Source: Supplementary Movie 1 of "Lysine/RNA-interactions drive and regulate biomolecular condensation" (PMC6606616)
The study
The authors ask what the amino acid lysine contributes to the condensation of proteins and peptides with RNA. They mix short synthetic peptides, or pieces of the human protein tau, with RNA in a test tube and examine the mixtures by microscopy, turbidity, photobleaching and NMR.

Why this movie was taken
It is part of the basic description of the lysine-rich peptide K3 (three KKASL repeats) mixed with RNA. There are no cells. The objects are K3/RNA droplets in buffer, seen by transmitted light in what appears to be differential interference contrast (DIC), as in the matching figure; the grey shading shows optical relief, not a fluorescent marker. The microscope was a Leica DM6000B with a 63x water-immersion objective. The related still image used 1 mM K3 and 0.5 mg/ml polyU RNA; the movie's own concentrations are not stated. Single panel, 23 frames. Frame interval and scale are not given, and no clock or scale bar is visible in the frames supplied.

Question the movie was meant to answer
How do the K3/RNA droplets behave over time, including when they are close to one another, and what does this suggest about their material state?

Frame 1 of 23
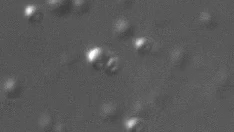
The mixture has already separated into two phases: compact droplets, presumably rich in K3 and RNA, are scattered through a more dilute solution. K3 carries six lysines in its three KKASL repeats, so at near-neutral pH each short peptide is strongly positive and can bridge phosphates on the long, negative RNA chains. Pairing of these charges, often helped by the release of small counterions, is known to drive complex coacervation in similar peptide/RNA mixtures. The bonds are individually weak and many, so molecules can swap partners and the dense phase may flow, though strong binding can instead give a gel or solid.

The test is what happens when droplets meet. Liquids should merge and relax to a single sphere under surface tension, whereas solids should stick and keep their outlines.

Here most droplets stand apart, some sharp and others blurred because they lie at different depths; a single still cannot show which float freely and which are held on a surface. Near the centre, a larger droplet lies beside a smaller one, close enough to touch in projection. Their relief patterns remain distinct, so they have not visibly merged, but they could be at different heights. One still frame cannot establish whether they are liquid.

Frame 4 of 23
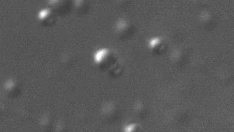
The central droplets travel together as a close pair, probably near contact, but nothing yet shows that K3 and RNA flow between them. While both drift, their separation in projection shrinks by less than a tenth and their axis turns slightly. The smaller one's bright near edge fades step by step until its relief runs into the shaded side of the larger one. In DIC that edge marks a steep optical step, so its loss could mean that the buffer gap is narrowing, or that the small droplet is tilting under or over its partner. The large droplet's bright cap keeps its size, whereas taking in its neighbour should enlarge it, so fusion has probably not begun.

The other sharp droplets stay compact as they move by unequal amounts, and one near the lower edge moves differently from the rest, suggesting flow plus Brownian motion. The blurred objects hardly move, so they are more likely held on a surface out of focus than floating freely.

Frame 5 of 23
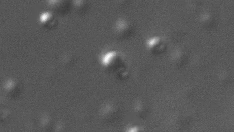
The central pair moves almost as one body, which strengthens the case that the two droplets are touching or nearly so. The large droplet and its smaller partner shift together by nearly the same distance and in the same direction, much farther than any other droplet. Two unattached droplets would be unlikely to keep step so closely, although a shared local current could carry both.

Moving together is not fusion. The pair stays as elongated as before, with the small partner's relief still protruding at the far end and the large droplet's cap unchanged in size. Surface tension has therefore not visibly pulled K3 and RNA into one shape. A film of buffer may still separate two liquid surfaces, or two gel-like droplets may have stuck together; this step cannot tell these apart.

The other sharp droplets take smaller steps in differing directions, so Brownian motion or uneven local flow moves them, while the blurred ones remain almost fixed.

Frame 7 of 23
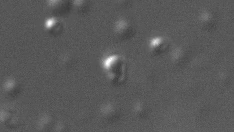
The central pair swings round without yet fusing. The small droplet stays a separate bump through frame 6, then the pair's axis turns further and the bump moves in below the large droplet. In the last frame a faint pale lobe appears just under the bright cap, probably the small partner's own lit edge coming into view, and a curved edge runs along the far side of the pair. These edges could suggest a filled notch, but the body is no shorter or broader overall and the large droplet's cap keeps its size and brightness. Rotation of a touching pair therefore explains the step better than K3 and RNA flowing through a wide neck.

A liquid pair can linger like this while the last buffer film between the surfaces drains, or while like charges on them repel; either is a guess here. A stuck gel pair would look the same.

Unpaired sharp droplets remain compact while drifting, the right-hand one shifting up and back, as Brownian motion or shifting flow would produce. The droplet at the lower edge leaves view.

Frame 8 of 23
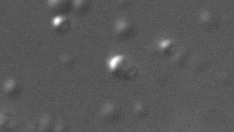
The central pair turns again and still looks like two bodies in contact or overlap, not one relaxed droplet. The pale lobe below the bright cap disappears, and the shaded part now stretches obliquely away from the cap as a faint tail. The large droplet's cap is the same size and brightness as before, so there is no sign that it has taken in its partner's K3 and RNA. The smoother appearance more likely comes from the small droplet swinging behind or beside the large one, where its own relief is weak.

The step therefore gives no test of the material. A liquid pair that has not yet opened a neck and a gel pair that has stuck would both keep two lobes while they rotate.

The other two sharp droplets shift the same way as the central pair, suggesting a shared current, while the blurred ones stay put. The right-hand one also dims, probably through a change of height or because it is starting to overlap a blurred neighbour.

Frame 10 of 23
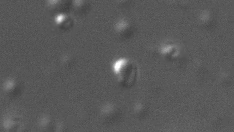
The central pair remains two-lobed while it turns. Its shaded side swings back below the large droplet and lengthens over these frames. By the last one, a weak pale bulge reappears beneath the bright cap, and a dark band and second curved edge lie inside the outer rim. The cap itself has hardly changed in size, so the small partner is probably still distinct and is coming round into view. A neck could be just starting to open at the bulge, but K3 and RNA have not visibly merged into one body. The pair also jumps in the last step, and fine striping suggests motion during exposure, which could double some edges.

The case for liquid therefore stays open until one outline forms and remains round.

The right-hand droplet broadens and gains a second lobe where a faint, stationary neighbour lay, so it may be meeting that neighbour, although overlap or defocus could look the same. The three sharp droplets now move in different directions, which weakens the idea of one shared current.

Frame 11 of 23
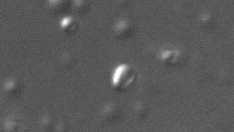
The central partners fuse in this step, the clearest event so far. In the previous frame the bright cap ended partway down the body, leaving a bulge beyond it; now one smooth, unbroken bright edge runs along the whole left flank and the outline is a broad oval. The cap lengthens by about a third and its total brightness rises by about 40%, while the unpaired upper-left droplet's cap stays within its earlier range. That fits a neck opening wide within one frame, as K3 and RNA flow together and surface tension fills the indentation. A partner rotating into line could look similar if this proved to be brief. The pair kept two lobes for many frames before this, so the wait was probably for contact or film drainage, not for flow inside the droplets.

A bright line remains inside the shaded side, but the unpaired upper-left droplet shows a fainter one, so it may be optical and not a boundary between partners.

The right-hand pair keeps two lobes and has not visibly merged. All three sharp objects move downward, with different sideways steps, while the blurred ones stay put, so a shared current with added Brownian motion is again plausible.

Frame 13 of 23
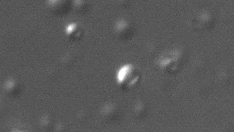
The central droplet settles further toward a sphere, which favours complete fusion. Its bright cap becomes about a tenth shorter and nearly a tenth thicker in two same-direction steps, while the cap's area stays the same, and no bulge reappears as the body drifts to the right. This shortening at constant area fits surface tension drawing in a K3/RNA liquid whose charge contacts keep exchanging, whereas a stuck gel pair should hold its length. A slow turn of an oval body could still contribute. The inner bright line persists, but the unpaired upper-left droplet keeps a similar inner spot, so it is more likely light bending through a rounded droplet than a second partner.

The right-hand droplet has not fused with its blurred neighbour. It slides down past the neighbour, which has held its place from the start, so their combined shape becomes slanted but keeps two lobes. They are probably overlapping at different heights, though a brief touch cannot be excluded.

A blurred droplet at the lower left moves out of view while its neighbours stay fixed, so blurred droplets are not all held on a surface.

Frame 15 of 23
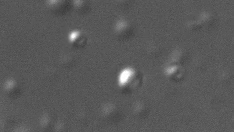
The central droplet behaves more like one fused K3/RNA body, because its bright cap stays continuous and grows broader while no second lobe returns. The cap keeps shortening and widening, and its proportions now match those of the large droplet before it fused. The oval of the cap is therefore mostly DIC shading, and the body is probably close to round. The inner bright line fades over both steps. Loss of the last internal boundary could do this, but a small focus shift could too, so the cap's steady rounding is the better evidence.

The right-hand objects now separate: a sharper lower droplet with its own dark rim moves down and away, while the blurred upper one stays in place. They were therefore most likely passing at different heights. Their parting shows that overlap in projection need not mean contact, so it says nothing about whether the droplets resist fusion.

All three sharp droplets end lower, consistent with a shared current plus Brownian motion, while most blurred ones stay fixed.

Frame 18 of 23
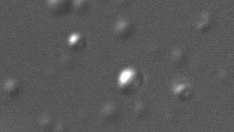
The central K3/RNA body has nearly reached a steady shape, as expected once surface tension has little area left to remove. Over three steps it keeps one continuous bright cap, slightly shorter at most, and no second lobe reappears. This strengthens the case for a fused liquid droplet, although a gel that had set in this shape would also hold still. The unpaired upper-left droplet has a cap slanted the same way, so DIC shading probably accounts for most of the remaining oval.

The central droplet also almost stops moving, while the right-hand droplet travels well downward and the upper-left one wanders and ends slightly lower. It may have come close to or touched a surface, or flow may differ with height; its larger size alone would only slow Brownian motion modestly.

The right-hand droplet leaves its blurred neighbour behind, intact and unmoved, supporting passage at different heights. At the upper right, a faint mobile object lies close against a blurred one and overlaps it, but fusion cannot be distinguished from overlap.

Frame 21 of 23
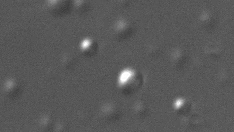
The fused K3/RNA body now seems anchored: its position and continuous bright cap are unchanged over three steps while the two other sharp droplets keep travelling. Brownian motion should jostle a free droplet, so it has probably stuck to a surface; condensates often adhere to glass (PMC11145189). It stays sharp and bright, however, while the fixed small droplets are blurred, so it has not visibly spread out, and it may sit on a different surface or simply stand taller. No second lobe returns, which still favours complete fusion, but a pinned body can no longer tumble to reveal a hidden side, and a set gel would look equally steady.

The right-hand droplet keeps moving downward while its cap becomes compact and its inner ring disappears. An apparently unfused droplet can therefore gain and lose such a mark, probably through a change in height, which supports the optical reading of the central inner line. The upper-left droplet drifts toward the central one, but a wide gap remains.

At the upper right, the faint mobile object separates from the blurred one, which stays in place, so their earlier overlap was not fusion.

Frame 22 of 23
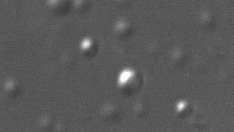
The fused K3/RNA body stays put and keeps its shape for another step, as expected of a droplet that has finished relaxing and probably sticks to a surface. Its single bright cap is unchanged and no notch or second lobe returns. This adds persistence, but no new test of whether the interior still flows, because nothing deforms it or meets it.

The right-hand droplet again moves down and slightly outward, away from the centre, with its compact cap intact, so the surrounding buffer still carries or jostles free droplets. The upper-left droplet barely moves, however, so I should not treat one quiet step as proof of anchoring; the central droplet's case rests on several such steps in a row. Local flow may differ with height, or the upper-left droplet may be nearing a surface too.

The faint mobile object at the upper right becomes harder to see, probably by leaving focus rather than dissolving, while most blurred droplets remain fixed. No new contact or fusion is visible.

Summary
K3, a short peptide with six lysines, pairs its positive charges with RNA phosphates, and the mixture has already separated into dense droplets and dilute buffer at frame 1. Many weak, exchangeable contacts would let the dense phase flow while surface tension favours round shapes. A large and a small droplet lie side by side at frame 1 and travel together, turning about each other as a two-lobed pair until frame 10. The large one's bright DIC cap keeps its size throughout. Between frames 10 and 11 they fuse: the cap lengthens by about a third in one step and the bulge is gone. The joined body then shortens and widens without changing its cap area, fastest at first. By frame 15 its proportions match those of the large droplet before fusion, and it keeps that shape to frame 22. From about frame 15 it hardly moves, probably held on a surface. The other sharp droplets drift and stay compact, and most blurred ones stay fixed. The right-hand droplet passes over or under a fixed blurred neighbour from about frame 10 to frame 15 and leaves it unchanged. Real times are unknown because no frame interval is given.

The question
The movie answers largely yes for liquid behaviour. Two K3/RNA droplets became one smooth body that relaxed toward round and stayed so (frames 10, 11, 13, 15 and 22). Solid particles, or a gel pair that had only stuck together, should have kept the notch and the length. Merging within one frame and relaxing over about four more suggests that flow is quick compared with the wait beforehand. The limits are that only one fusion is visible, the pair rotated before it, and a small focus change near frame 15 may exaggerate the last rounding. A partner hidden behind the large droplet is unlikely, because the enlarged cap lasted for the rest of the movie. Without time, scale or photobleaching here, viscosity and molecular exchange cannot be judged, nor can slow gelation after fusion.

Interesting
1. The partners stayed close for about ten frames before joining. A draining buffer film or charge repulsion between droplet surfaces could delay fusion. The delay is clear in projection; confidence in its cause is low, because the height of each droplet is unknown. In the study's tau/dextran movie a pair also travels as two lobes before merging within one frame, so such waiting is not special to K3. Holding droplets together with optical tweezers while varying salt or the K3:RNA ratio, and measuring droplet charge, would test this.

2. The fused droplet stopped moving while others drifted. K3/RNA may adhere to the glass, perhaps through lysines and its negative charge; lysine-peptide/RNA droplets can wet an unpassivated plastic surface (PMC10275638). The arrest is clear, but its cause is a moderate-confidence guess. In the study's K18/RNA movie a droplet that stops fades as it settles, whereas this one stays bright, so any contact here has not spread it visibly. Side-view confocal imaging on bare and passivated glass would show contact and wetting.

3. Inner rings or lines in the sharp droplets come and go, and are weaker or gone by frame 22. Focus is the likeliest cause, as droplets change height; a drifting K18/RNA droplet shows the same ring and loses it on stopping. Internal dilute pockets are a less likely alternative, and confidence in them is low. Focus stacks with labelled K3 and RNA would separate the two.

